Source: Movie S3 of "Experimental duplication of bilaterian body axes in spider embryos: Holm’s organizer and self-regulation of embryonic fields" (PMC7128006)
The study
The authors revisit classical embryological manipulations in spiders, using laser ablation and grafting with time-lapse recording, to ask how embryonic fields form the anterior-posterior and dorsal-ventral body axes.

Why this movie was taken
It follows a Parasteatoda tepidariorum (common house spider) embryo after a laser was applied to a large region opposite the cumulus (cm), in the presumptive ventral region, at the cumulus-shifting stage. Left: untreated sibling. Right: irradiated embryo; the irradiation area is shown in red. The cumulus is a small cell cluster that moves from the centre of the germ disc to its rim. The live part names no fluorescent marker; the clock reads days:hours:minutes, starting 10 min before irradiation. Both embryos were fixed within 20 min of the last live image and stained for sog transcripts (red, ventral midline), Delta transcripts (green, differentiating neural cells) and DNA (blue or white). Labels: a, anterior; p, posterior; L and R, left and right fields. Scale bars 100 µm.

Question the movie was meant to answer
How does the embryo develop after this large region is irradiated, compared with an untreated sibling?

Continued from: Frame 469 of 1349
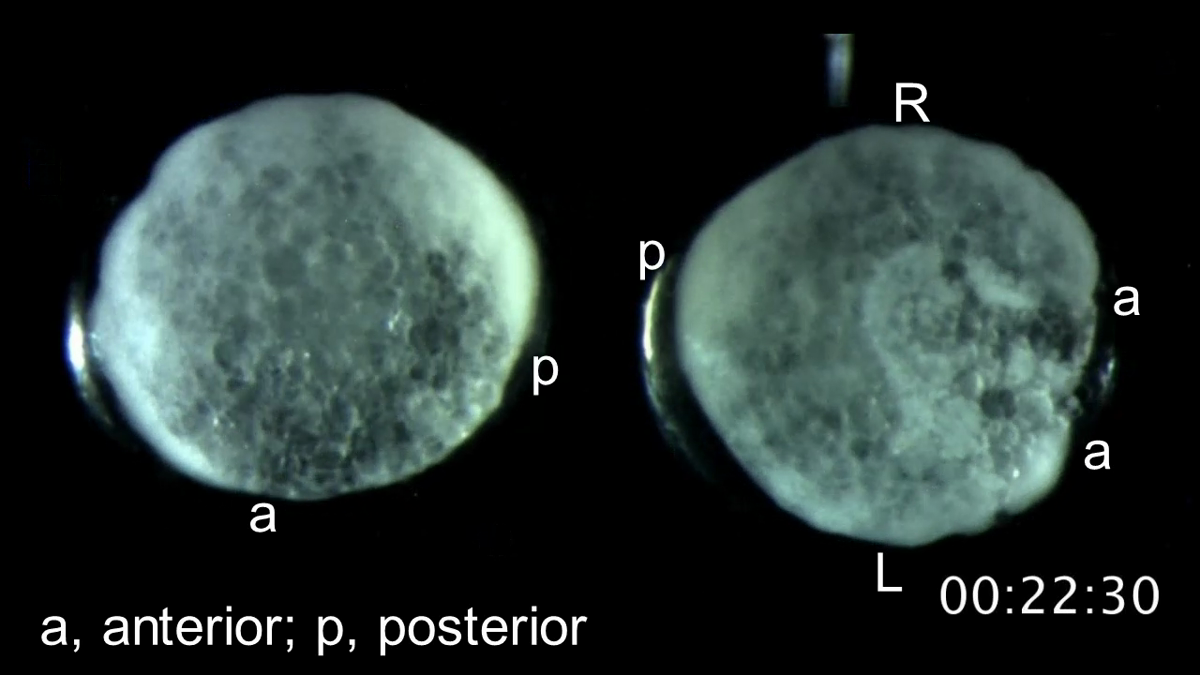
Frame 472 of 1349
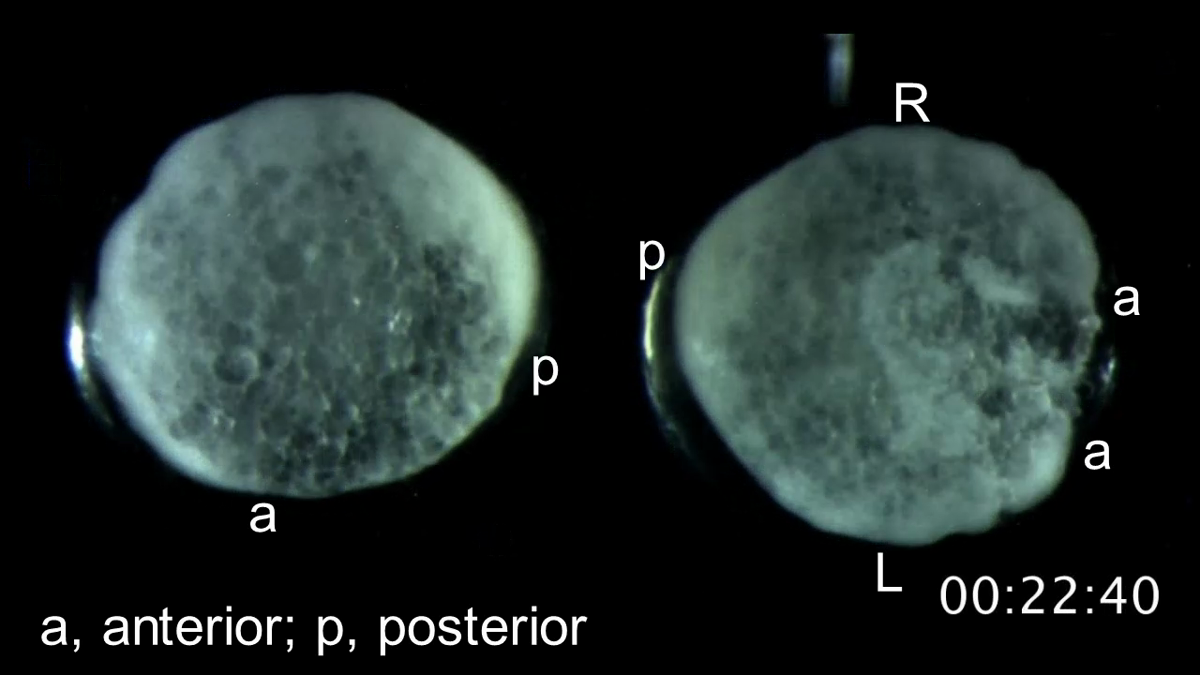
Neither embryo changes stage in these 10 minutes; the visible activity is mostly in the yolk. In the untreated sibling, globules across the open dorsal field change position or sharpness, and one near the anterior flank gains a distinct rim, while the thick germ band edges stay in place. This suggests that soft yolk is shifting beneath a very thin extraembryonic covering, although small changes in focus could also contribute. The germ band itself is changing shape too slowly to show here.

In the irradiated embryo, the left and right anterior shoulders and the notch between them keep their arrangement, so the split persists without visible joining or retraction, and the faint undulations of the right field's edge hold their places. Several dark globules near the debris become less distinct, and the pale tissue inside the wound looks smoother. Because this happens so quickly, globule visibility alone is weak evidence for tissue thinning. No midline is visible.

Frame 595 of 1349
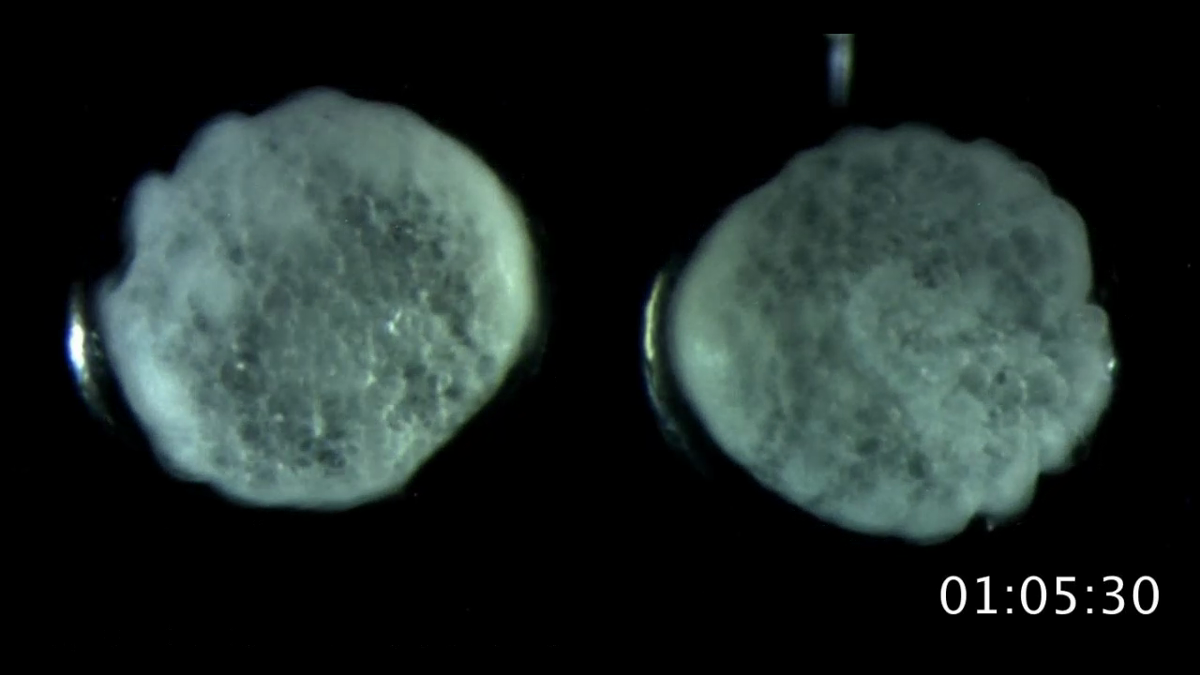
Both embryos are now giving the germ band a repeating pattern, probably prosomal segments and early limb buds. In the irradiated embryo, the right field's faint undulations sharpen into scallops by about 23–24 hours. Similar bulges follow along the left field and stand out by 26–28 hours, while the posterior end stays smooth. Each field therefore seems to subdivide along its own anterior-posterior axis without the ablated ventral tissue. The untreated sibling bulges later, from about 28 hours, between its anterior and posterior ends, which fits the treated embryo being slightly ahead. Pale rounded lobes there also appear beside the yolk, probably limb buds seen end-on.

Between the treated fields, the dark gap fills with pale, globular material, mostly by 26 hours, and the bright dead strip becomes indistinct. Thin surviving cells may be covering the yolk, or debris and yolk may have shifted. Deep notches still separate the left field from the wound mass, so filling does not demonstrate fusion. No ventral midline is visible.

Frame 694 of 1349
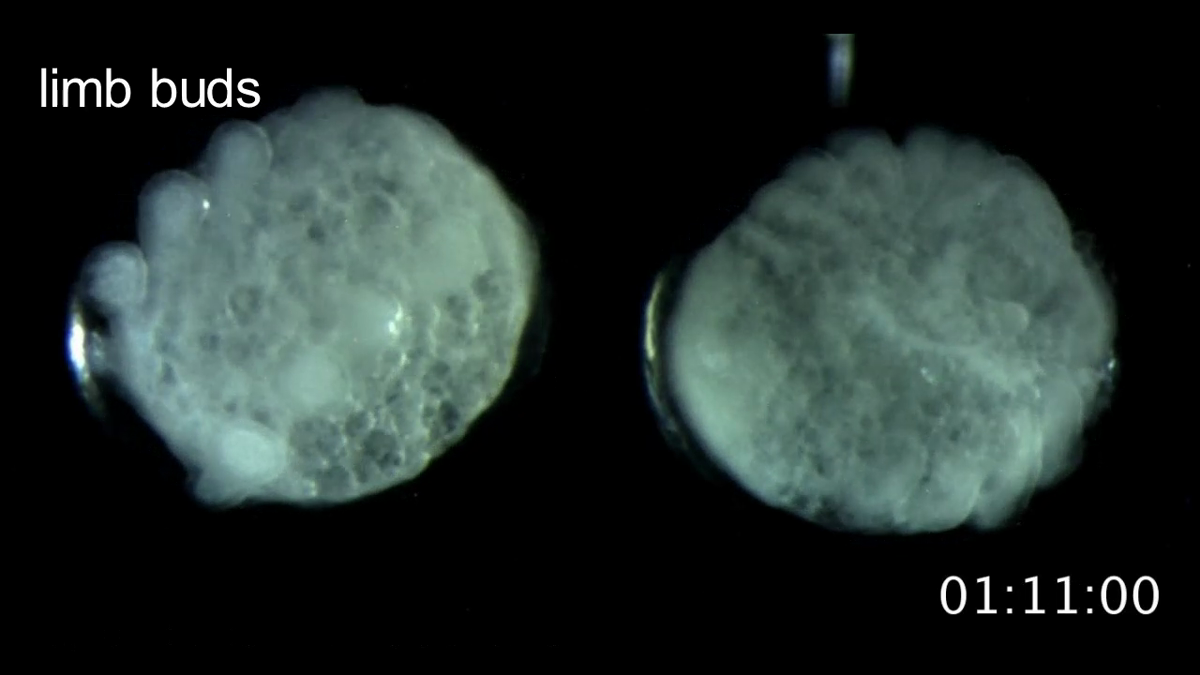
The untreated sibling pushes out paired limb buds, so its segmented germ band is now making appendages on both sides of the body. Pale patches round up from about 30 hours, and by 33 hours they form two rows, one projecting in profile and one seen end-on beside the yolk, with the ventral germ band between them. In other work, knocking down Distal-less severely truncates this spider's limbs (PMC3197691). The end-on row also shifts toward the yolk, but the tissue between the rows moves the same way by roughly 60 µm, so turning of the embryo explains much of it.

In the irradiated embryo, the right field's scallops deepen into separate lobes, probably limb buds, and transverse furrows sharpen toward the posterior from about 34 hours. The left field forms elongated lobes too, so both keep serial patterning. Smoother tissue replaces the globules between them, and by 33–34 hours a pale ridge runs there, with small rounded lobes lining its right-field side. These could be buds on the right field's wound-side margin, or extruded cells and droplets; the ridge could be a tissue edge, a fold or a seam. It does not establish a ventral midline.

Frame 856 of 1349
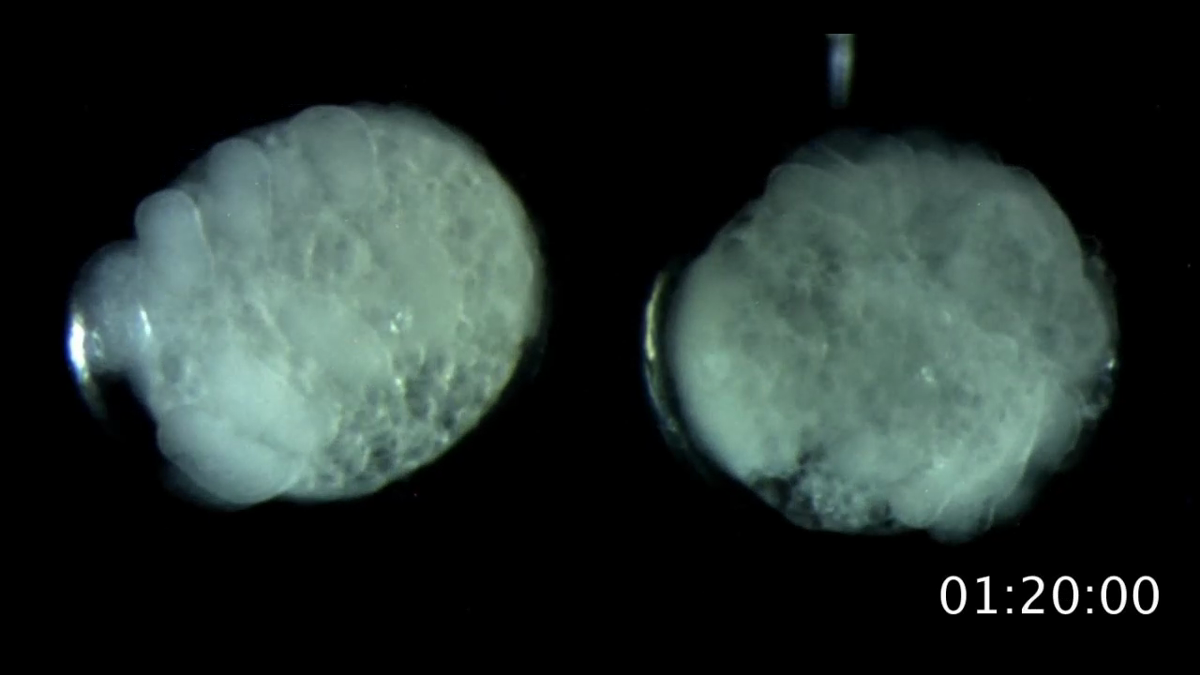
The untreated sibling lengthens its leg buds, now labelled L1–L4 in two rows, so its paired fields share the same segmental order. The buds round up and are plainly oval by about 39 h 30 min. Mesoderm and ectoderm are probably growing outward together along the leg axis. In the row beside the yolk, L1 and L2 become large pale lobes: their outer ends stay near where the buds arose while their inner ends extend toward the opposite row, so the legs are growing across the ventral side. Yolk appears outside the profile row near 39 h 30 min and is largely hidden again by 44 h, so embryo turning or tissue shifting contributes to the buds' apparent displacement.

The irradiated embryo does not show comparable leg elongation. Its transverse furrows soften and the right field's lobes lose definition, perhaps through tissue movement, though lobes persist in the left field. The pale ridge also fades by about 41 h, so it was a transient surface feature; whether a midline lies beneath cannot be judged in reflected light. From about 35–38 h, dark globules emerge at the lower edge, with granular fragments, spreading clearly by 44 h. Yolk or old debris is probably becoming exposed, or tissue there is breaking down; ventral recovery is not evident here.

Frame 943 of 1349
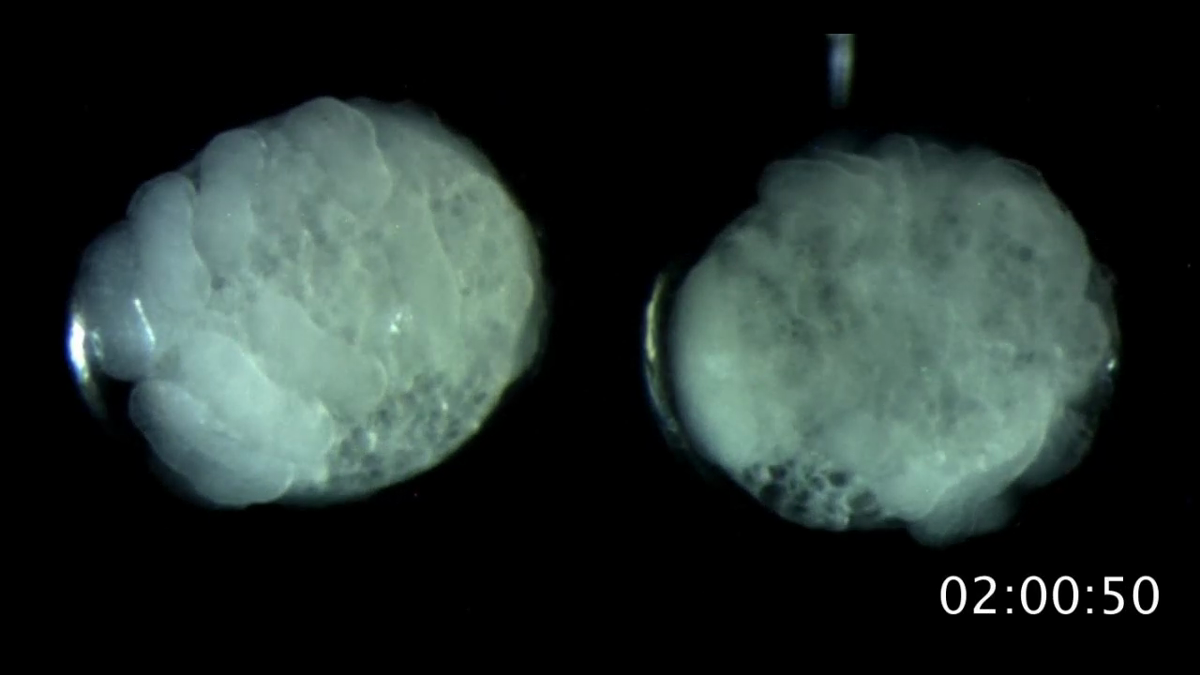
The untreated sibling keeps lengthening its legs by directed growth and now separates them into distinct appendages. In the row beside the yolk, the leg next to L2 turns from a blurred patch into a clear finger, gradually from about 46 h. Its rounded end near the yolk stays about where the bud arose, so this is probably the leg's base side, while the inner end reaches toward the opposite row. L1 and L2 stretch the same way and their furrow deepens, and the profile row extends to meet them. The two rows are therefore growing toward each other over the ventral side. Epithelium and mesoderm are probably extending together along each leg; joints are not yet clear.

The irradiated embryo still grows, though less regularly. At its lower edge, ragged fragments give way by 46–48 h to clean, closely packed globules within a smooth outline, favouring exposed yolk over continuing tissue breakdown. The lobe beside this yolk protrudes further, and lobes along the opposite margin gain sharper, overlapping edges. These are probably limb buds, so the tissue is alive and patterned. Outgrowth remains stunted or disordered beside the sibling's, and no ventral midline is visible.

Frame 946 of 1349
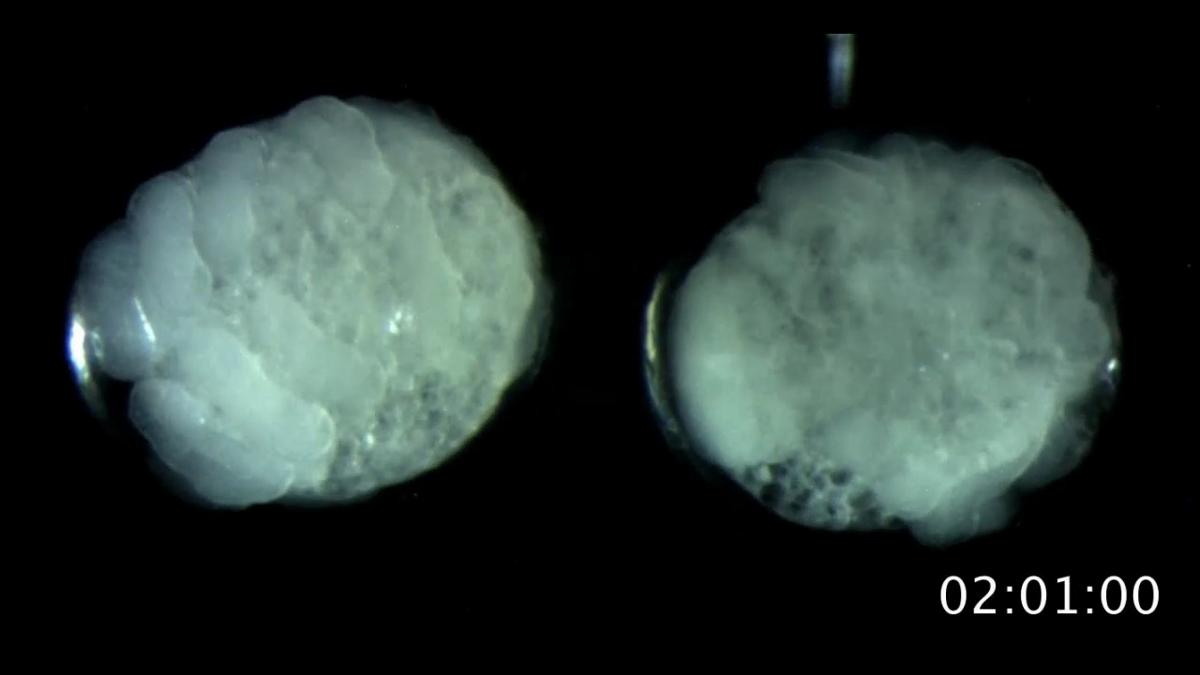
Neither embryo reaches a new stage in these 10 minutes; the yolk and soft surfaces shift slightly while the body pattern holds. In the untreated sibling, the legs keep their positions and lengths. The outer end of one leg beside the yolk gains a crisp rounded rim while that of its neighbour becomes less distinct, and yolk globules beside them change arrangement and clarity. Real outgrowth would not make one outline sharper and the next vaguer this quickly, so the tissue is probably rising and sinking slightly over mobile yolk, or focus has changed. Sharpness of an outline alone is therefore a weak sign of leg growth; the slow advance of the inner ends toward the opposite row is better evidence.

In the irradiated embryo, the globules in the exposed yolk rearrange within the same smooth outline, so this patch is neither visibly closing nor breaking down. The protruding lobe beside it and the overlapping lobes on the opposite margin persist. No ventral midline appears between the fields.

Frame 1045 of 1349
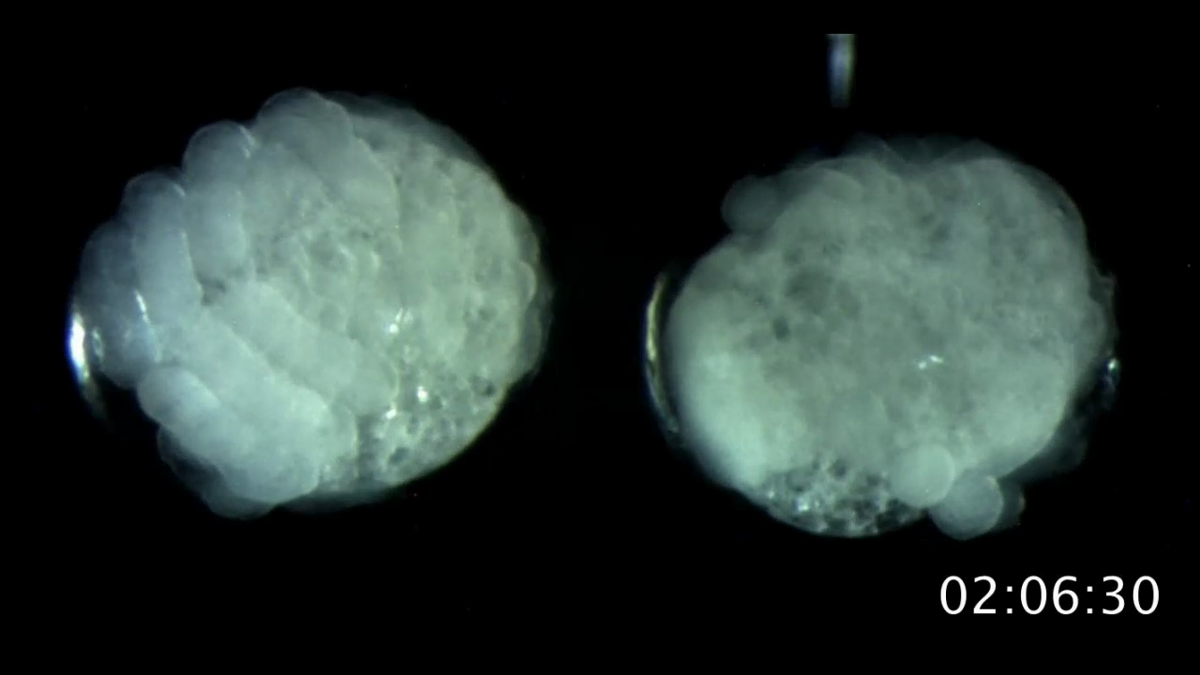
The irradiated embryo is now making unmistakable outgrowths, probably limb buds, on opposite margins. The protruding lobe beside the exposed yolk resolves into a short row of smooth, rounded buds, gradually until about 52 h 40 min and then sharply by 54 h 30 min. On the opposite margin, another bud pushes clear of the body outline from about 50–52 h. Their smooth, persistent outlines fit growing epithelium around a mesodermal core better than extruded dying tissue, so each field can probably start appendages without the ablated ventral cells. The buds remain short and round, so limb growth now lags the sibling even though this embryo began ahead.

The untreated sibling's legs become longer, parallel fingers separated by deeper furrows, with the inner ends of the two rows now closely apposed over the ventral side. Lobes also appear along its far margin, perhaps segmental tissue coming into view.

The treated embryo's yolk patch stays open, and the smooth surface between the buds shows no ventral midline.

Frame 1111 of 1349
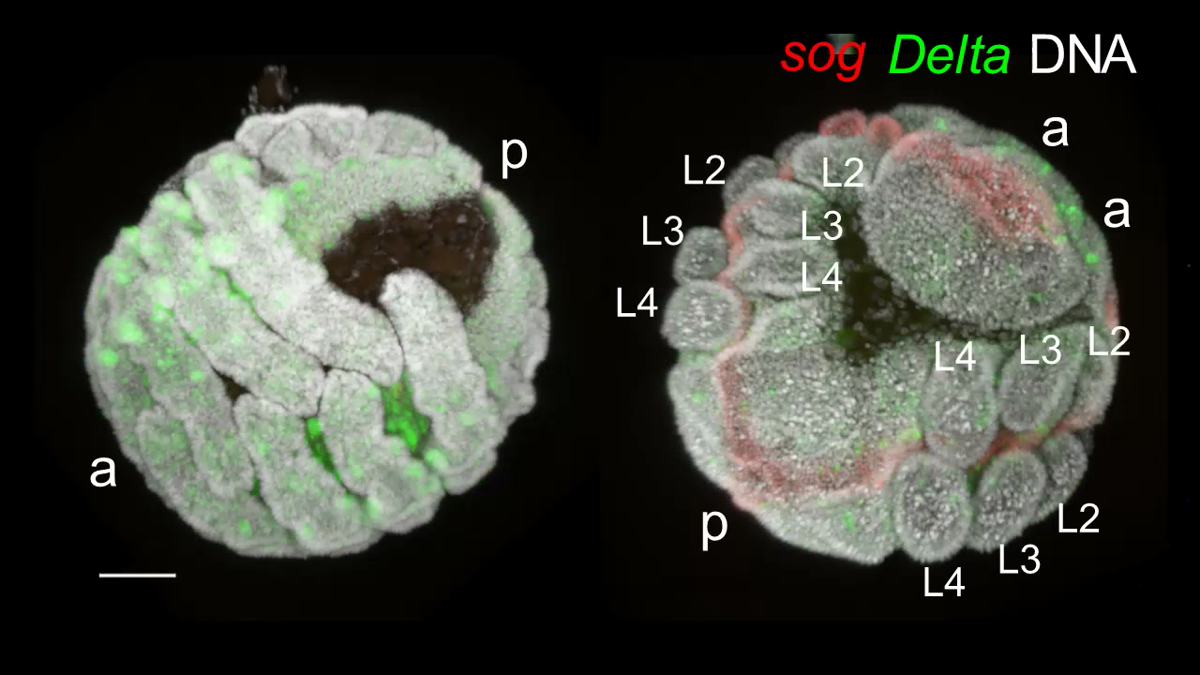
The irradiated embryo has regulated by building two ventral axes that share one posterior. In the fixed embryo, one sog line runs through the right field and another through the left, each with L2–L4 on both sides, and the lines converge in an arc around the single posterior lobe. Each field therefore has a ventral midline and paired limbs made from surviving cells, with yolk exposed between the inner leg rows. Probably, Dpp/Sog patterning rescaled within each separated field and the wound-side margin took on more lateral or dorsal fates. Surface reflectance could not reveal these midlines, so when they arose is unknown.

The live record skips from 54 h 30 min to 68 h 10 min. By that last view, the treated embryo's exposed yolk is much less conspicuous and its legs remain short and rounded, whereas the sibling's are long and meet across the ventral side. In the fixed sibling, Delta marks spots on the legs and fine dots along both posterior halves, consistent with neural differentiation; the solid signal in clefts between legs, where nuclear stain is weak, may be background or deeper tissue. Delta is sparse and punctate in the treated embryo. Yolk shows between the sibling's posterior halves and no continuous sog midline is visible, so it has probably split ventrally, as spider embryos do in inversion.

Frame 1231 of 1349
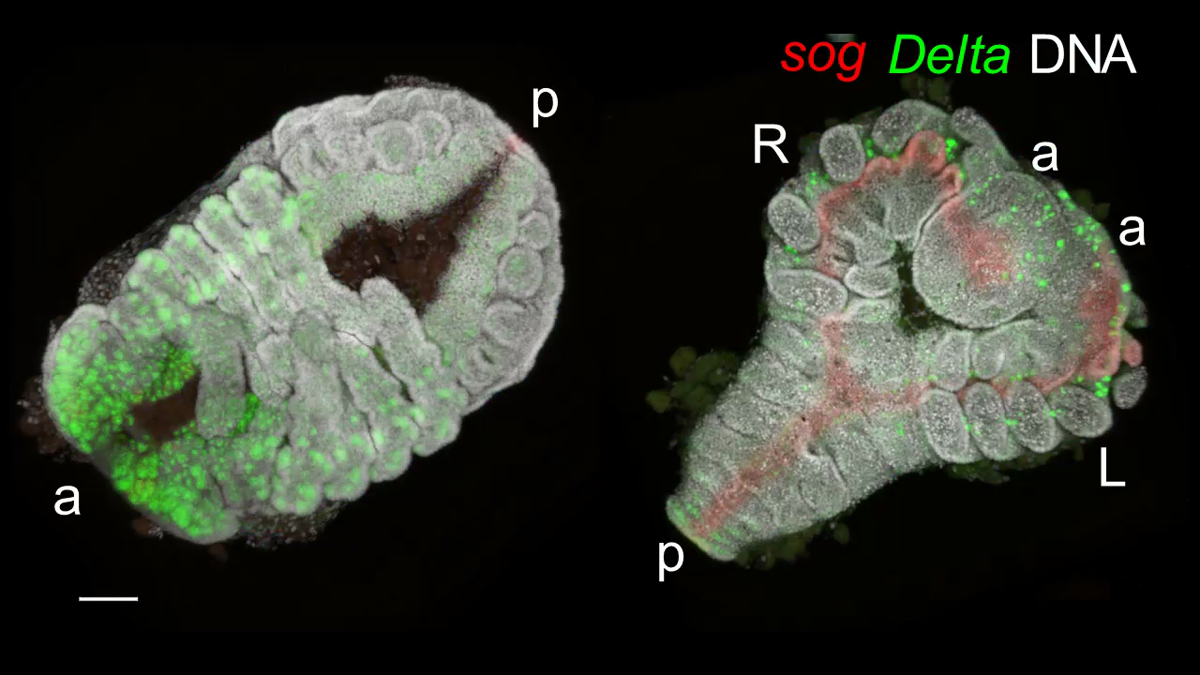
Nothing develops here: these are the same fixed embryos, now flattened so the whole body plan shows. The irradiated embryo is a twin with a Y-shaped midline. One sog line runs up a shared, segmented posterior trunk, then forks near the base of the leg-bearing region into separate right and left midlines, each flanked by limb buds and leading to its own anterior end with a broad sog patch. The earlier arc around the posterior was this fork, foreshortened. The two arms are not free at the front: nuclei fill the space between the two head patches without a visible gap, so the heads are continuous or overlapping, and with the inner leg rows they ring a small window of yolk. The geometry fits the wound: cutting the disc from near its rim inward probably separated future anterior territories, each of which established a dorsal-ventral pattern, while cells nearer the centre stayed one field.

The sibling has one axis. Its yolk gap lies between paired posterior halves carrying small buds, with fine Delta dots along the inner edges and sog only where they meet at the tip. This matches the ventral sulcus of inversion, described as tapering toward the posterior in this species (PMC7128004). Delta cells crowd its head and repeat through its segments; they are far sparser in the twin, consistent with delayed or reduced neurogenesis.

